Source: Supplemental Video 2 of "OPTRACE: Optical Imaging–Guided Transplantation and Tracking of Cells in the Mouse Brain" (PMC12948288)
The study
The authors use transparent glass pipettes to place labelled cells in the mouse brain, and optical imaging to observe the delivery and then the transplanted cells and surrounding host tissue.

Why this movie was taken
It films an injection under two-photon fluorescence microscopy (TPFM). The opening card, "Experimental setup", shows a micromanipulator connected with a Nanoject, a glass pipette loaded with cells, an objective and an ex vivo mouse brain. According to the methods, C17.2 mouse neural stem cells labelled with GFP (2.5 × 10⁷ cells per mL) are injected through a pipette of 110 µm inner diameter into a dissected brain in cold artificial cerebrospinal fluid, with 960 nm excitation. The microscope has green and red detection channels; GFP should be in the green one. What the red signal represents is not stated. Scale bar 100 µm. The last frame has a printed clock, 00:09 s; the frame interval and playback speed are not given.

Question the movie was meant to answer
What can be seen of the pipette and the labelled cells during an injection, and where does the signal change over time?

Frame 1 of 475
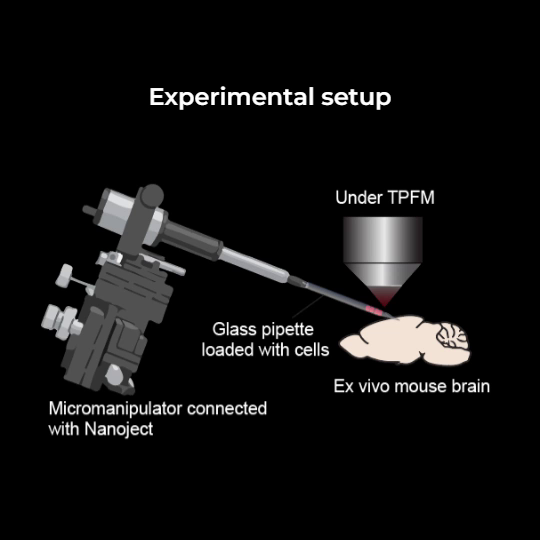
The system is a suspension of C17.2 cells, an immortalised neural stem cell line from neonatal mouse cerebellum, about to be pushed from a glass pipette into a dissected mouse brain. The cells make GFP, so two-photon excitation at 960 nm should reveal their cytoplasm inside the clear glass as well as in tissue. At the stated density, each nanolitre carries about 25 cells, and the 110 µm bore is probably wide enough for several rounded cells abreast. The Nanoject supplies the pressure, so cell movement over seconds should be passive flow, not migration.

The host tissue resists that flow. Brain extracellular space is known to be far narrower than a cell body, so delivered cells must push tissue aside, collect in a cavity or leak back along the pipette. Without circulation, and kept cold, this brain can show the mechanics of delivery but not engraftment or a normal immune response.

The experiment asks whether the cells can be followed from pipette to tissue. For now, no living cell is imaged: the opening diagram only shows a loaded plug near a tip touching the dorsal forebrain, upstream of any release. Its colouring does not establish what the red channel reports.

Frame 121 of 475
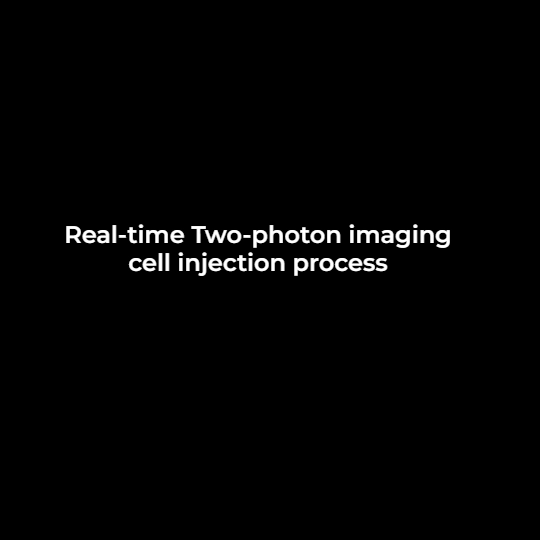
Neither the C17.2 cells nor the brain has been imaged yet: the setup diagram stays unchanged and then gives way to a title announcing real-time two-photon imaging of the injection. This interval therefore says nothing about whether cells have left the pipette.

"Real-time" does set the timescale for what follows, if it means playback at true speed. Over seconds, the cells cannot appreciably change their GFP content, because making and maturing the protein is known to take many minutes to hours. They also have no time to divide or differentiate. A rise or fall in GFP signal should therefore mostly report cells entering or leaving the imaged volume. Two-photon excitation is confined to a thin layer, so a cell that disappears may have moved above or below focus rather than died or lost its GFP.

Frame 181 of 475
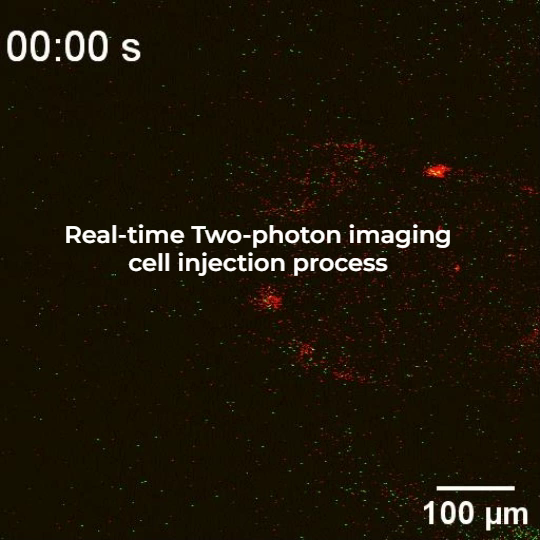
At clock zero, the delivery site holds no C17.2 cells that can be recognised by GFP. That channel shows only scattered specks, far smaller than a cell body, with a faint denser patch at the field edge that is too weak to identify. The cells are probably still higher in the pipette or outside the thin excited layer, though the lingering title may mean this image is still fading in.

The longer-wavelength channel instead picks out a broken, blunt-ended outline about 300 µm across, with a few brighter patches roughly 30 µm wide. The outline is probably the pipette tip: it is wider than the 110 µm bore, so it may follow the outer wall or the tissue pressed against it. The patches are larger than a typical single rounded cell and could be autofluorescent debris, damaged tissue or clumps of material. This frame cannot separate these. It serves as the baseline against which any later GFP rise can be read as cell arrival.

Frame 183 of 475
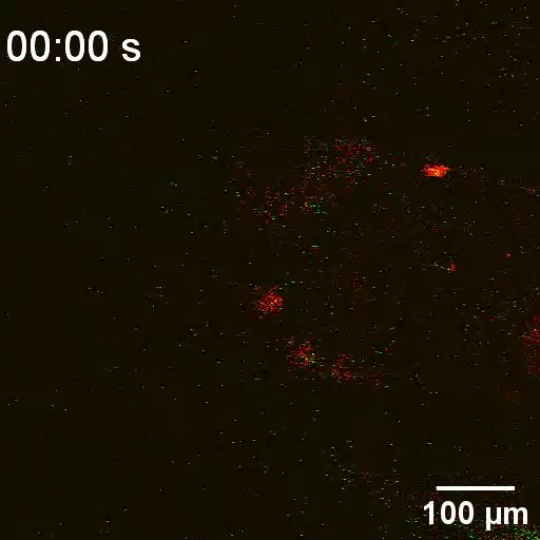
No C17.2 cells have arrived at the tip yet: the GFP channel still shows no cell-sized body in or ahead of the presumed pipette outline, and the clock still reads zero. With the title gone the scene is just as dim, so the image was not fading in, as I had suggested, and the lack of GFP-bright cells in this plane holds.

The fluid inside the outline is probably already moving. A small particle about 10 µm across, seen in the longer-wavelength channel, shifts about 6 µm toward the blunt end over these few frames. The larger patches keep their places, so they are held against glass or tissue rather than carried. So short a step gives a direction but no reliable speed, and slow leakage or pressure equalisation could move the particle as well as the Nanoject could. The scattered GFP-channel specks change from frame to frame and are probably detector noise, whereas the weak patch at the field edge persists and could be tissue autofluorescence or out-of-focus GFP.

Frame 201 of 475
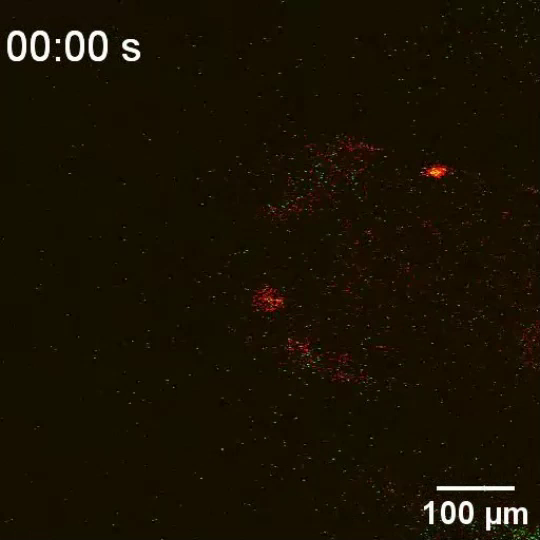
Fluid at the presumed tip is already moving toward the opening, but no C17.2 cells recognisable by GFP have arrived. Inside the outline, the small particle seen in the longer-wavelength channel, about 10 µm across, keeps drifting toward the blunt end. It covers roughly 50 µm at a steady pace before it fades close to the noise, while the clock still reads zero. That is far too fast for a crawling cell, so it is being carried, and its fading probably means it is leaving the thin excited layer. It could be debris or a GFP-poor cell running ahead of the suspension.

The larger patches and the outline hold still to within a micrometre or two through this drift, so they are attached to glass or tissue, and neither the pipette nor the brain is shifting enough to explain the motion. Flow is therefore established before any plug is seen, although slow pressure equalisation or leakage could move one particle just as well as a Nanoject pulse.

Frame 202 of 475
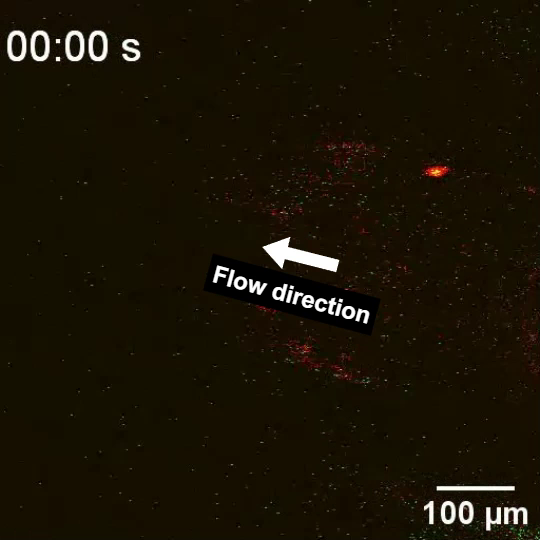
The suspension has not visibly advanced in this single-frame step: no cell-sized GFP body has appeared inside the presumed tip or ahead of it, and the clock still reads zero. What is new is the authors' flow arrow, which points along the pipette toward its blunt end. That matches the drift of the small particle seen earlier and supports reading it as carried outward, toward the tissue. The arrow gives the direction of delivery, but it does not show that the Nanoject is pushing at this moment.

The patch near the blunt end has not been swept away; the label covers most of it, and a faint rim remains at the label's edge. The uncovered patch higher up the pipette and the broken outline hold their places, so they are still best explained as material fixed to glass or tissue.

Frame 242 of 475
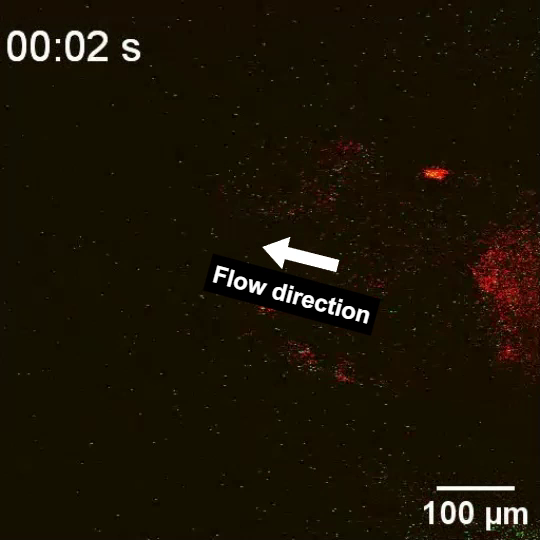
A broad plug of material, probably the leading part of the C17.2 suspension, is now moving down the pipette toward its opening. Between clock 1 and 2 s, its front advances roughly 50–60 µm along the flow arrow while the plug brightens and fills in behind it; brightening may account for part of that advance. The patch on the upper wall and the material near the tip stay put, so this is transport within the pipette rather than a shift of the whole preparation. Pressure from the Nanoject is the likely driver. The brightening probably reflects more material entering the excited layer.

The plug appears mainly in the longer-wavelength channel, with only a very faint GFP-channel rise in the same place, so my plan to read arrival from GFP alone was too narrow. Packed cells carrying another label, a dye in the carrier or debris could all give this signal, spillover could give the faint GFP-channel part, and individual cells are not resolved. At about 170 µm across, the plug also exceeds the stated 110 µm bore, leaving its confinement uncertain. Nothing has visibly been released into tissue.

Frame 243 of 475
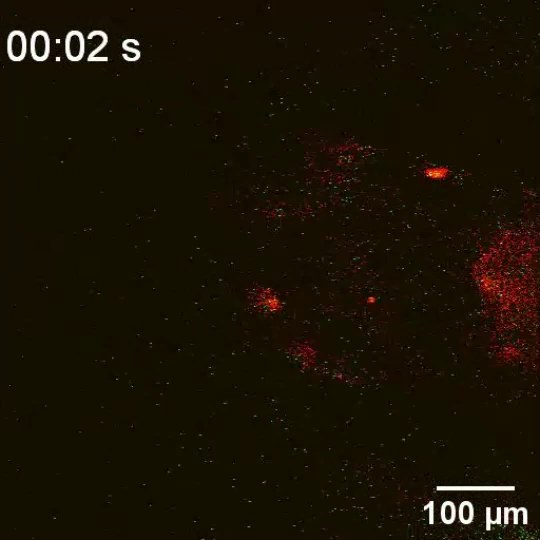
The suspension makes no measurable advance in this single-frame step: the front and brightness of the plug differ only within noise, and the clock still reads 2 s. The flow label is gone, exposing the region just inside the blunt end. The patch there, about 20–25 µm across, is still in place, which confirms that the flow so far has not dislodged it. It is probably stuck to the glass or to tissue at the opening.

A compact body about 10 µm across also lies in the path of the plug, roughly 130 µm ahead of its front. The label would have covered this spot, so the body need not have just arrived. Its size suits a single rounded cell running ahead of the suspension, but it appears in the longer-wavelength channel without clear GFP, so debris fits equally well. Whether it drifts toward the opening in later frames will show if it is free in the fluid or attached.

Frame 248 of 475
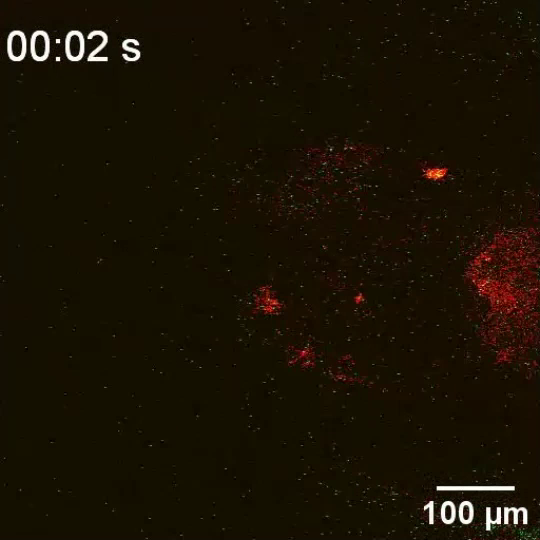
The fluid between the plug and the opening is moving too, so pressure is driving the whole column toward the tip. The compact body ahead of the plug is free: it drifts steadily about 16 µm along the delivery direction, while the plug's front advances roughly 8 µm. Taking about 30 frames per clock second, that is close to 100 µm per second for the body and about 45–50 µm per second for the front. Neural stem cells in brain tissue are nearly immobile, and even the fast neuroblasts they produce crawl only about 60–80 µm per hour [PMC2780296], so this is passive transport.

The body runs about twice as fast as the plug. In laminar flow through a tube, fluid on the axis moves at up to twice the mean speed, whereas a packed plug travels near the mean, so the body probably rides a central streamline in clear fluid. The patches at the upper wall and near the opening stay put as the fluid passes, strengthening the case that they are attached.

The body still lacks clear GFP, so cell or debris remains open, and no material visibly leaves the tip.

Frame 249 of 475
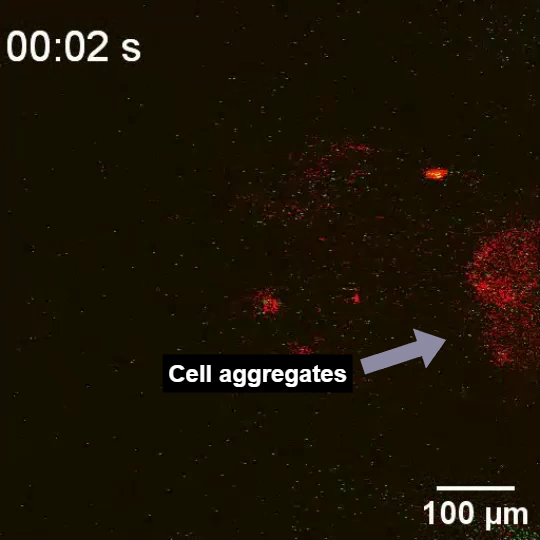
The C17.2 cells are probably reaching the tip as clumps rather than as an even suspension: the authors now label the advancing plug "Cell aggregates". That is their identification, since individual cells are still not resolved, but it makes debris or carrier dye alone a less likely source of the signal. At the stated density, evenly spread cells would sit roughly 35 µm apart, whereas this plug gives a nearly continuous, uneven signal, as locally concentrated cells would. Neural stem cells in suspension are known to settle and to stick together through adhesion molecules or DNA from broken cells; either could be at work here.

The plug's GFP-channel signal is still very faint, so the label does not explain the longer-wavelength signal. Another dye, autofluorescence from damaged cells, or channel settings remain possible.

Over this single-frame step the plug's front does not measurably advance. The free body ahead shifts only about 3 µm toward the opening, consistent with its earlier drift, and no release is visible.

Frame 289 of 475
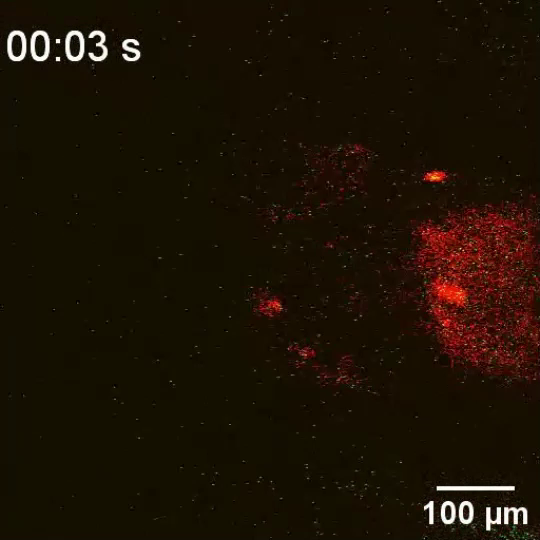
The cells are moving toward the opening as a packed mass carried by flow. Between clock 2 and 3 s the front of the plug advances steadily by about 65 µm, while the patches on the wall and near the opening stay fixed. A bright clump about 40 µm across sharpens just behind the front and travels with it without dispersing. It is large enough for several cells, so it supports the authors' "aggregates", probably held together by adhesion or DNA from broken cells.

The free body ahead covers about 60 µm in little more than half a second, still about twice as fast as the front, then fades before reaching the opening. Its pace does not change on the way, so it shows no sign of fluid speeding up in a narrowing lumen; it probably kept to a central streamline, then left the excited layer. The plug also narrows toward its front, and its width still exceeds the 110 µm bore, which may describe only the tip.

GFP-channel signal overlapping the plug has grown but stays weak. Spillover or autofluorescence remains possible, since the fixed wall patch shows this overlap too. No release is visible.

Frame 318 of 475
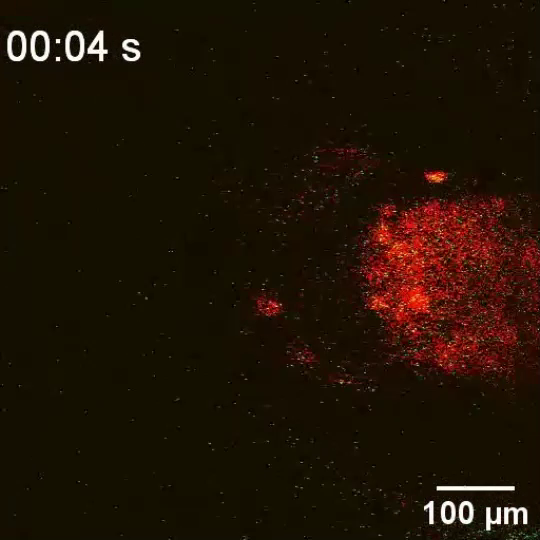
The packed cells are still being pushed toward the opening, and the front of the mass is becoming denser and lumpier. Between clock 3 and 4 s its leading edge advances about 70 µm, somewhat faster per frame than before. The cells inside do not speed up: the bright clump moves only about 45 µm, at an even pace near 50 µm per second. The edge therefore probably outruns the mass because more clumps come into the excited layer ahead of it or ride faster streamlines, rather than because the whole flow accelerates. The fixed patches stay put.

The clump falls behind the front, correcting my note that the two travel together. Meanwhile a second clump appears at the upper front and smaller ones appear ahead of the first. A second of adhesion forming new clumps is less likely than clumps moving into the layer from above or below. The trailing region near the field edge dims, which may mean fewer cells there or cells out of focus.

GFP-channel overlap is strongest in the brightest clumps, so it could be labelled cells or spillover. The front remains over 100 µm short of the patch near the opening, and no release is visible.

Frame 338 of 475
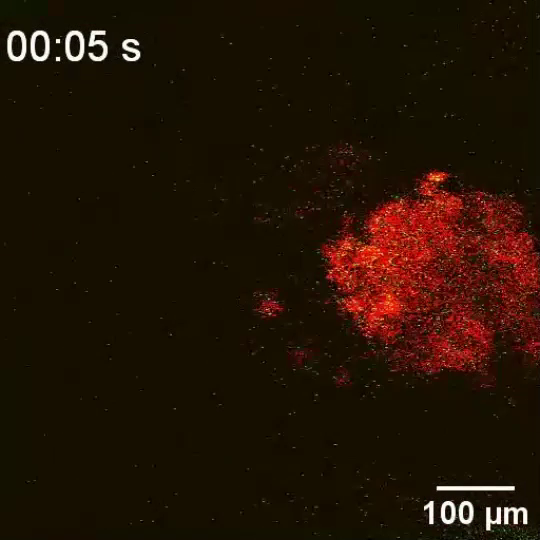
The cells keep moving toward the opening as one mass, now clearly made of aggregates tens of micrometres across rather than an even suspension. Between clock 4 and 5 s the front advances about 45–50 µm, at nearly the same rate per frame as before, so delivery looks steady. The mass brightens and its edge becomes lobed, with darker gaps between lobes. Its texture moves at one speed, about 55 µm per second, from rear to front, so the brightening probably comes from clumps entering the excited layer rather than from cells being squeezed together along the flow.

The upper front aggregate now leads, while the lower bright clump, moving only about 35 µm, lags further. That favours different streamlines, or new clumps coming into view at the edge, over new adhesion. A small clump also rises beside the fixed wall patch, appears to touch it, and slips about 15 µm toward the tip. The patch therefore probably sits on the inner glass and has not snagged the passing cells.

Signal near the field edge has recovered, so the earlier dimming was a gap or focus effect, not the end of the plug. The front is still about 60 µm short of the patch near the opening, with no visible release.

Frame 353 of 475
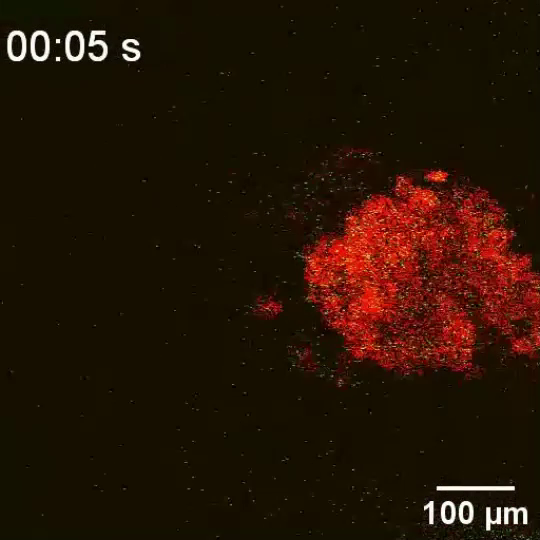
The packed cells are still being carried toward the opening, now more as one cohesive body. The front advances about 25 µm, a slower rate per frame than before, and the lower bright clump covers almost the same distance, so its lag has nearly stopped. The cells inside have not slowed: from the rear to just behind the front they keep moving at about 55 µm per second. The leading edge has only dropped to the pace of the mass, so neither jamming nor a fall in driving pressure is needed. Probably fewer new clumps are coming into the excited layer ahead of it.

The small clump beside the fixed wall patch moves about 30 µm and a clear dark gap opens between them, confirming that the patch does not hold passing cells. The upper rear edge of the mass has moved into view, leaving signal-free lumen behind it, while a lower tail still reaches the field edge. The plug is therefore probably a finite clump, unless its rear is only out of focus.

Its front is now about 30 µm short of the unmoved patch near the opening, with no visible release.

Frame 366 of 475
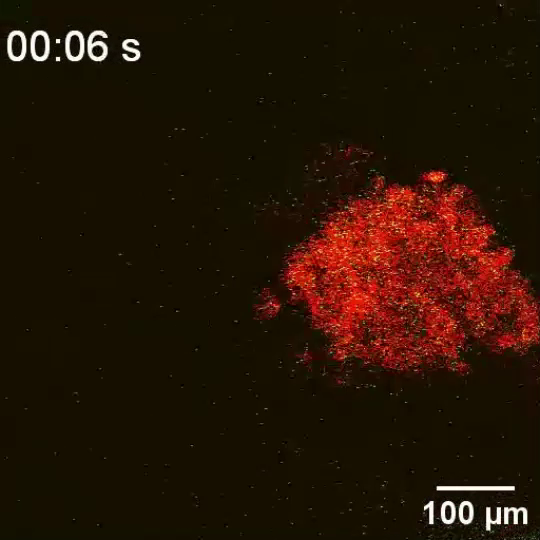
The aggregates approach the opening at an even pace, with a more pointed leading edge. The front, the interior and the upper rear edge all advance about 20–25 µm, so the mass keeps its length along the flow; the cells are being carried together, at about 55 µm per second, and are neither stretched nor held back. If the lumen narrows here, it does not yet make the cells speed up in this plane. The pointed front may instead show how the rounded end of the lumen cuts the imaged layer.

The darker gaps inside the mass are filling in, probably as cells shift into the excited layer, although a little closer packing across the flow would look similar. The small clump near the wall moves about 30 µm and fades, while the fixed wall patch stays put.

The front now lies beside the unmoved patch near the opening, about 15–20 µm away, without displacing it. The rear tail still reaches the field edge, and no release is visible.

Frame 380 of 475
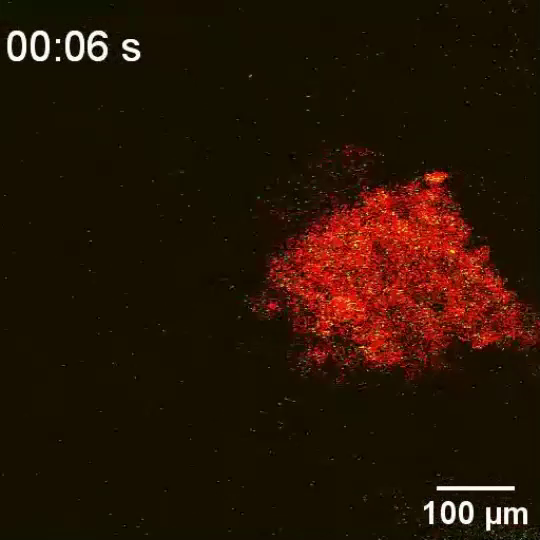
The cells keep flowing toward the presumed opening at an unchanged pace, but the visible front is starting to lag behind them. Interior and rear move about 25 µm, and aggregates just behind the front move as fast as those at the rear, whereas the leading edge advances only about 10–20 µm. The leading edge also becomes blunter, and weak signal fills in along its lower side.

Because the leading cells themselves do not slow, crowding against resistance at the exit is unlikely. They are more probably dropping out of the thin excited layer as they reach the blunt end, either by leaving through the opening or by following a tilted lumen below the plane. The total signal in the mass, which had been rising, levels off over this interval, as expected if losses at the front now balance arrivals.

The fixed wall patch stays in place as the trailing edge clears the lumen behind it. The patch near the opening dims as the front comes almost into contact, but it is not visibly carried off. The tail at the field edge is thinning, supporting a finite plug. No cells are clearly beyond the opening.

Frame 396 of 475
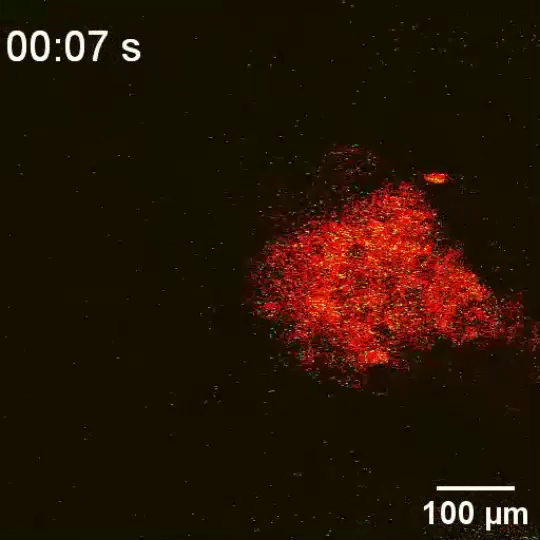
The cells still flow toward the presumed opening at about 55–60 µm per second, and they now fade gradually as they reach it. The interior and a bright clump advance about 30 µm and the upper rear edge 30–35 µm, while the leading edge moves only about 15–20 µm and turns ragged. Signal falls off smoothly over roughly the last 80–90 µm before the edge, yet the cells in that zone keep moving. A pile-up would slow them and brighten the front, so leading cells are probably passing out of the thin excited layer. Exit through an opening tilted out of this plane would look like this too, but the frames do not show it.

The front now overlaps the place of the patch near the opening, which can no longer be told apart. It may be buried or have been carried along, so its firm attachment there is no longer certain. The wall patch stays put as a clear gap opens behind the passing cells. The tail breaks into faint fragments, strengthening the case for a finite plug. No cells appear clearly in tissue beyond the tip.

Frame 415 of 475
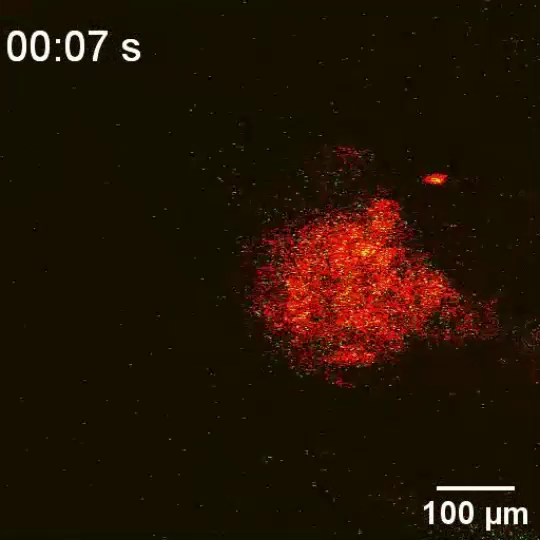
Cells are probably leaving the excited layer at the presumed opening about as fast as the flow brings new ones up to it. The leading edge has essentially stopped, while the lower bright clump, the upper rear peak and the rest of the interior move about 35 µm toward it and the rear lobe about 40 µm. The mass therefore shortens, but only a spot in its interior brightens clearly, and the front stays faint and ragged. Real packing should brighten the whole mass and slow its leading part, and neither is seen; the total signal falls instead.

A fixed edge where arriving cells fade fits exit through an opening tilted out of this plane, or cells following a sloping lumen out of focus. A blockage is unlikely while material right behind the edge keeps moving. The wall patch and a faint piece of the outline stay put, so the preparation has not shifted enough in this interval to explain the change. The tail is shrinking, but no cells appear in tissue beyond the edge, so release remains an inference.

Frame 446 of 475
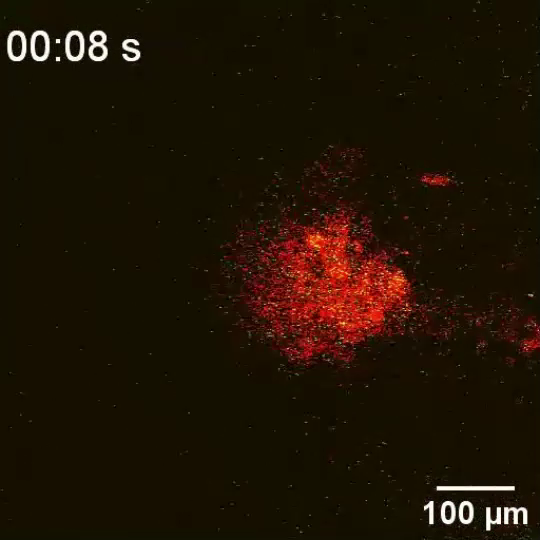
Pressure is still driving the cells toward the presumed opening, where they increasingly drop out of the imaged layer. The interior bright clump advances about 65 µm and the rear lobes about 50 µm, slightly faster at the end than before, while the leading edge creeps only about 20 µm and its side of the mass turns faint and speckled. The faint edge did move, so my "essentially stopped" was too strong. The aggregates behind stay brighter, and the fade-out zone keeps its place as cells pass through it, so they probably follow a path out of focus; outflow through a tilted opening remains possible.

The wall patch keeps its place along the flow but dims, so a slight focus change or bleaching may explain part of the fading.

A new clump and small fragments brighten near the field edge behind the thinning tail, but they stay where they appear while tail cells beside them stream past. They are therefore probably attached to the glass or settled on the lumen wall and coming into focus, rather than a fresh supply, which again points to a change in depth. No separate cells are visible in tissue, so release remains unproven.

